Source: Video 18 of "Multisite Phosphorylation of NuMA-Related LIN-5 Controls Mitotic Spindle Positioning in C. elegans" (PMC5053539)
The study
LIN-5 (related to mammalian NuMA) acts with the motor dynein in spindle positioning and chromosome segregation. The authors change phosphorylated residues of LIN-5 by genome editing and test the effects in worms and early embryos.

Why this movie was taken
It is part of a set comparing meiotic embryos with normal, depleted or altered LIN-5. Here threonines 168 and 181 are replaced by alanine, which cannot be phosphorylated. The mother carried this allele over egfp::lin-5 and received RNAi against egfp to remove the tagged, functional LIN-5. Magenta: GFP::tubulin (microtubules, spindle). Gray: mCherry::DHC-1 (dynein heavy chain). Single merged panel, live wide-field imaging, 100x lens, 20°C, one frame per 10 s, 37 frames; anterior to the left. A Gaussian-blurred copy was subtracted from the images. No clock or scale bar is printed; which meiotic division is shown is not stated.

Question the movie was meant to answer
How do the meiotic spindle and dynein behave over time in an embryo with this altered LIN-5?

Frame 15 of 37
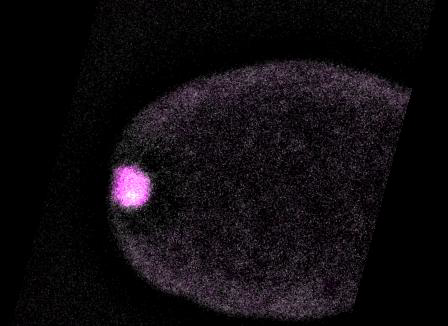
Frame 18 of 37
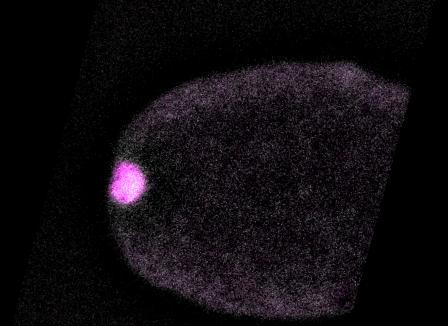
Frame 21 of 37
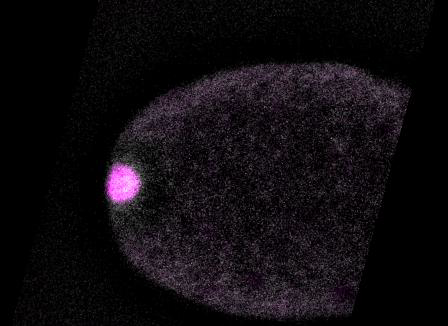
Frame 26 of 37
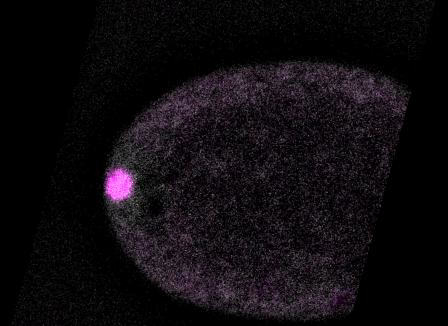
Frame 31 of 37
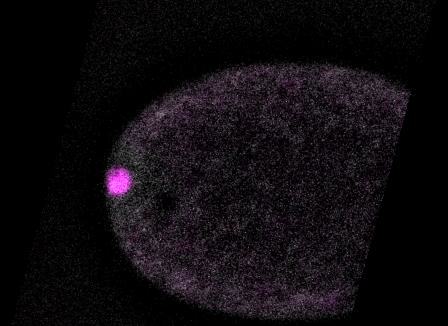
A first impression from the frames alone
Dynein leaves the contracting spindle ahead of tubulin and never forms paired polar caps. Seen: dynein overlaps tubulin until about frame 16, then fades relative to tubulin while tubulin density is still rising (to about frame 21), and is nearly gone by frame 31. Cytoplasmic dynein barely changes, which argues against bleaching. Known: in normal oocytes dynein builds up at the poles around anaphase onset and leaves later. Earlier notes record caps in the normal embryo and none in the LIN-5-depleted embryo of this set. Inference: early dynein coating and late polar recruitment or retention may be separate steps, and only the late step needs T168/T181 phosphorylation. Low LIN-5 dose or a spindle axis pointing at the viewer could also explain it.

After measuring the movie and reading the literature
Dynein drains off the shrinking mutant meiotic spindle
In one worm embryo whose LIN-5 cannot be phosphorylated at two sites, the motor dynein fades evenly from the shrinking meiotic spindle faster than the microtubules do, instead of first gathering into two bright caps at its ends, as the source paper already reports.

Not testable here: there is no chromosome marker, no z-stack, no meiotic movie with one normal LIN-5 copy after RNAi, and only one embryo per genotype.

When a normal worm egg enters meiotic anaphase, its spindle shortens, turns and gathers dynein into two caps. In this embryo the LIN-5 that remains should carry alanine at T168 and T181. The first reader saw dynein coat the spindle, then fade ahead of tubulin, with no caps.

That observation holds. In the unsubtracted single-channel videos, mean dynein peaks at frame 17 and tubulin at 20-21. Dynein is below half by frames 28-30, while tubulin never is, in six of six analysis settings. Cytoplasmic dynein is flat, so this is not bleaching. A cap index reaching 1.45 in the normal embryo never exceeds 0.88 here, and enlarged images show diffuse dynein that simply dims.

Three measurements narrow it. Dynein first steps up with tubulin at frames 14-17, and returns to its starting density only near 80% of maximum area. A quarter to a third of peak density remains at frame 31. And the normal spindle also loses dynein relative to tubulin, only later, after the caps. What differs is the timing and the missing caps, not the order of departure.

Caps are missing in three of three altered-LIN-5 embryos and present in one of one normal embryo. Early loss is seen in two of the three: this one and the depleted embryo. The aspartate movie ends without it. When the spindle has shrunk to 60% of maximum area, cytoplasm-corrected dynein is 1.10-1.14 of its reference in the normal embryo, 0.83-0.84 here and 0.45-0.56 after depletion.

The best explanation is loss of LIN-5 function in gathering and holding dynein at the poles, while early coating does not need it. Low dose is unlikely: one untagged LIN-5 copy still marks poles and cortex after the same RNAi, though in mitotic embryos. An end-on spindle cannot be excluded for this embryo, but the paper counts no focus in 17. That lost phosphorylation is the cause is untested: aspartate fails as alanine does, and the authors allow for misfolding. The interpretation is therefore only partly supported.

The finding is not new. The source paper describes diffuse dynein followed by gradual loss from the anaphase spindle, calls both mutants indistinguishable from depletion, counts it in Fig 7B and proposes the two-step model. The nearest other paper opened, PMC8963883, describes the normal rise and fall of polar dynein and the effects of LIN-5 depletion. Only a one-embryo time course is added.

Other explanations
1. Bleaching: cytoplasmic dynein flat. <0.02.
2. Merge saturation or blur subtraction: the loss is in unsubtracted S17 and holds for 6 of 6 analysis settings. <0.02.
3. Spindle axis pointing at the viewer: could merge two caps into one disc; no z-stack to test. It would not make dynein fall, and 0/17 in the paper argues against it as a general cause. About 0.05 for this embryo.
4. Low LIN-5 dose: no meiotic one-copy wild-type movie. Against: Fig 6 and S8 Fig show LIN-5 at poles and cortex of lin-5(+)/egfp::lin-5 embryos after egfp RNAi, and of the AA and DD embryos, and serine substitution is functional. Those are stained mitotic embryos, not meiosis. About 0.05.
5. Misfolded N-terminus or dynein-contact defect independent of phosphorylation: not separable here; about 0.35 within the LIN-5-loss explanation.
6. Spindle leaving focus: sharpness measure steady at 0.02-0.03 in tubulin. <0.05.

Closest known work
PMC5053539 (source, opened): same observation, same experiment, essentially the same two-stage reading. Left as new: only the time course (dynein peaks about 3 frames before tubulin), in one embryo.
PMC8963883 (opened at selected passages), nearest other paper: normal oocyte dynein is weak on the spindle, strong at poles in early anaphase and lower by late anaphase; lin-5(RNAi) splays poles and disturbs rotation; it credits earlier work with LIN-5 targeting dynein to oocyte poles. Differs: depletion, no phosphosite mutants.
PMC5706958 and PMC11623564 (search abstracts only): NuMA brings dynein-dynactin to minus ends; NuMA N-terminus drives dynein motility. Mammalian cells or in vitro.
van der Voet 2009, Ellefson and McNally 2009 and 2011, Crowder 2015: cited in PMC8963883, not found by search, not read.

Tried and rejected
Merge channels for tubulin density: saturated. Linear unmixing of merge from S16/S17: not useful after blur subtraction. Local-ring dynein background: negative late, replaced by a late-frame template. Lowest mask threshold for the normal merge: puts maximum area at frame 1 and gives unusable ratios, so not used for it. Size-matched values without cytoplasm correction (1.07, 0.85, 0.52): replaced by corrected ones. Dynein step at frames 14-17 as a LIN-5-independent surge: not claimed. S11, S14 and S20 not opened (five-movie limit).

